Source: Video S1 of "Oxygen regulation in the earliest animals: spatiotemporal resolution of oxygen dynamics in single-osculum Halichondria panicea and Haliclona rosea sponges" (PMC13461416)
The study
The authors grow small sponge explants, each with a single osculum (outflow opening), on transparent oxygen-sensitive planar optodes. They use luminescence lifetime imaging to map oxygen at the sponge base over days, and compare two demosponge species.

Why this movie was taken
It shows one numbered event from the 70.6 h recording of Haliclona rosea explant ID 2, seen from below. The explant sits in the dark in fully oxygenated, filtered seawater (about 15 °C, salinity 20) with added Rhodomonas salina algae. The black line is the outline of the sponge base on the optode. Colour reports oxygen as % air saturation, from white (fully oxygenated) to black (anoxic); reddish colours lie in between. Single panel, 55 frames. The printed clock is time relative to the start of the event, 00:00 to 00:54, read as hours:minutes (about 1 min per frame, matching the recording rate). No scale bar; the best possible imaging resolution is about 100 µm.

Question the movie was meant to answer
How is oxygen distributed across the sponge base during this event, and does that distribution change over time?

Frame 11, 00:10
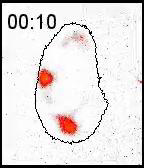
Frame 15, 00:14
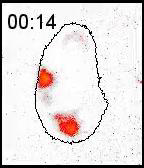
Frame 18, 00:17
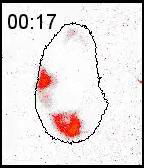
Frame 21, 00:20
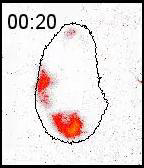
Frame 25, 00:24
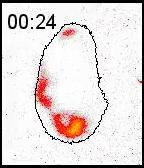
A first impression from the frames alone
The end deficit curls around a reoxygenated pocket, like a local ring or small rotor with its own centre. The patch starts as one spot, spreads both toward and away from the flank, and then clears inside. By 00:23-00:27 a hook of depleted tissue wraps the pocket, and at about 00:29-00:31 a faint rim nearly closes the circle. The arm on the flank side then clears while the core on the far side persists and moves. A faint streak on the central side also seems to drift toward the flank early on (00:03-00:12), which would match turning about the pocket, but it is near the noise. The notes treat this patch as one arm of a body-wide rotation. A broken ring or a rotor centred on the pocket is a different geometry, and it explains why the lobe first grew toward the flank, against the overall direction. Excitable media form such curled fronts; applying that here is inference.

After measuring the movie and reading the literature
Low-oxygen spot opens into a broken ring
In one event in one small sponge, a low-oxygen spot spread outward while its oldest part got its oxygen back, so it became a lopsided, broken ring that shrank to one moving fragment, and the recovered centre showed no sign of being a pivot.

First, what is missing: raw oxygen maps and canal anatomy, which would decide cause, are not available. The recovered pocket was seen in 1 of 3 testable patches, in one event of one animal, and in 0 of 2 other movies.

The lower patch of low oxygen does open into a hook around a recovered pocket. It behaves as a lopsided, broken ring rather than a small rotor.

It begins as one spot at 1-2 min and spreads at about 0.4-0.75 pixels per minute. Onset follows distance from the origin (R2 0.88-0.89), with a plane at 0.40-0.44 and an angular sweep about the pocket at 0.23-0.26. A measure that avoids my colour palette agrees. The early growth toward the flank is one side of this radial spread.

At 10-16 min every direction was losing oxygen while the centre had stopped or begun to recover. The centre dipped again, then cleared at 24-26 min, leaving a pocket about 4 pixels from the origin. The ring was always weak on the central side; its near-closure at 28-31 min is a faint but real rim. The flank-side arm cleared first and the far core faded last. Recovery order is only weakly radial.

A rotor needs a phase singularity at its centre. Tight loops around the pocket were zero in all but one frame at one threshold, while a synthetic rotor gave winding in every frame. Wider or shifted loops did wind, for up to thirteen minutes, with changing sign. That fits broken ends passing through, which were mapped as opposite-sign pairs, but it leaves some doubt.

The pocket is not permanently supplied: it was depleted in all three movies. A canal reopening first here remains possible. Diffusion from a fixed spot is unlikely alone, because the deficit deepened outward from 29 to 43-44%.

The paper calls the event a regular rotating anticlockwise spiral. My body-wide test supports that direction: winding around the body is +1 from 13 to 28 min, and up to +3 near the edge at about 24-34 min. So the local ring and body-wide rotation coexist: this arm starts radially and joins the common direction later. No point fired twice at deficits above 14%, so a completed turn is not shown.

That ventilation failed locally and the failure spread is inference; contraction and excitability are untested. Broken target waves that become spirals are known in Dictyostelium. What is new is the ring start of one arm in a sponge oxygen map.

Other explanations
1. Rotor centred on the pocket: about 6%. Test needed: phase winding. On radius 6-8 px loops around (66,120) it is 0 except one frame (21, radius 8, threshold 18); a synthetic rotor gives +1 in 28/28 frames, a synthetic ring 0. AGAINST my reading: shifted or larger loops do wind. Around (62,118) radius 10 gives -1 for 3-5 frames in 21-25; around (70,122) radius 14, threshold 18 gives +1 at 23-31 min; around (62,118) radius 18, threshold 10 gives +1 or +2 at 27-39 min. The sign changes with loop and time, as broken ends crossing the loop would give; opposite-sign ends were mapped directly, and the last two (about (88,110), (94,114) at 34 min) vanish by 36 min. The core also shifts anticlockwise about the pocket, while the other arm first grew the opposite way.

2. Always-supplied canal opening: strict form about 5%. The pocket was depleted here (D about 27) and its registered location reached D 43 in Video3 and 99.5 in Video2: 3 of 3 movies. A canal that reopens first in this event remains possible, about 30%, overlapping the best explanation. Overlaying canal anatomy, the decisive test, cannot be run: no anatomy is published with the movie.

3. Diffusion from one fixed spot: about 8% as the whole story. A simple model (three uptake rates) gave maximum deficit falling outward; observed rises. Speed alone does not exclude it.

4. One arm of body-wide rotation: about 60% for the later half, compatible with a ring start. Winding on a body loop at 70% of the outline is +1 (anticlockwise) at 13-28 min at all three thresholds. At 85% it is mostly +2 to +3 at about 24-34 min (thresholds 10, 14; +2 at threshold 8), and 0 or mixed at about 4-13 min. This supports the paper's direction.

5. Display artefact: about 4%; radial order holds in a palette-free measure.

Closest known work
Nearest: PMC13461416 (source, opened in passages). Same movie; reports mobile low-oxygen spirals that fuse and split and gives the anticlockwise sense, which my body-loop winding supports for about 13-34 min. Left as new: this arm begins as a radial spread, its oldest part recovers inside it, and no rotor sits at the pocket.

PMC6408547 (opened in passages): Dictyostelium model; target patterns arise from inhomogeneities, and a broken wave creates a spiral. Same kind of geometry; differs in organism, signal and repeated centres. So a broken target as the origin of a spiral is known elsewhere.

PMC11883242 (opened in passages): Ephydatia canal expansion travels wave-like from one end near the osculum. Same: travelling contractile behaviour. Differs: canal area, not oxygen; directional, no ring.

PMC9287330 (opened in passages): Ephydatia contraction sequence and calcium control. Candidate mechanism only; no oxygen map.

Kumala et al. 2021, Elliott and Leys 2007 and Harrison et al. 2024, cited by the source, did not come up in my searches and were not read.

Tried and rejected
Rotor at the pocket: not supported on tight loops; wider and shifted loops wind with changing sign. Streak as turning: fades in place. Fixed oxygenated opening: depleted in 3 of 3 movies. Stationary diffusion: fails in one simple model family. My own earlier wider claim, that body-wide rotation is only apparent: withdrawn, because the outer body loop winds up to +3. Ring with pocket in other patches: 2 of 3 do not show it. Pocket detector also fires on gaps between lobes, so its hits in Videos 2-3 are not counted. Could not be run: raw oxygen maps, canal anatomy, other recorded spiral events. Seven of the nine allowed literature queries I ran concerned sponges; none of the nine returned an oxygen ring in a sponge, in open-access titles and abstracts.

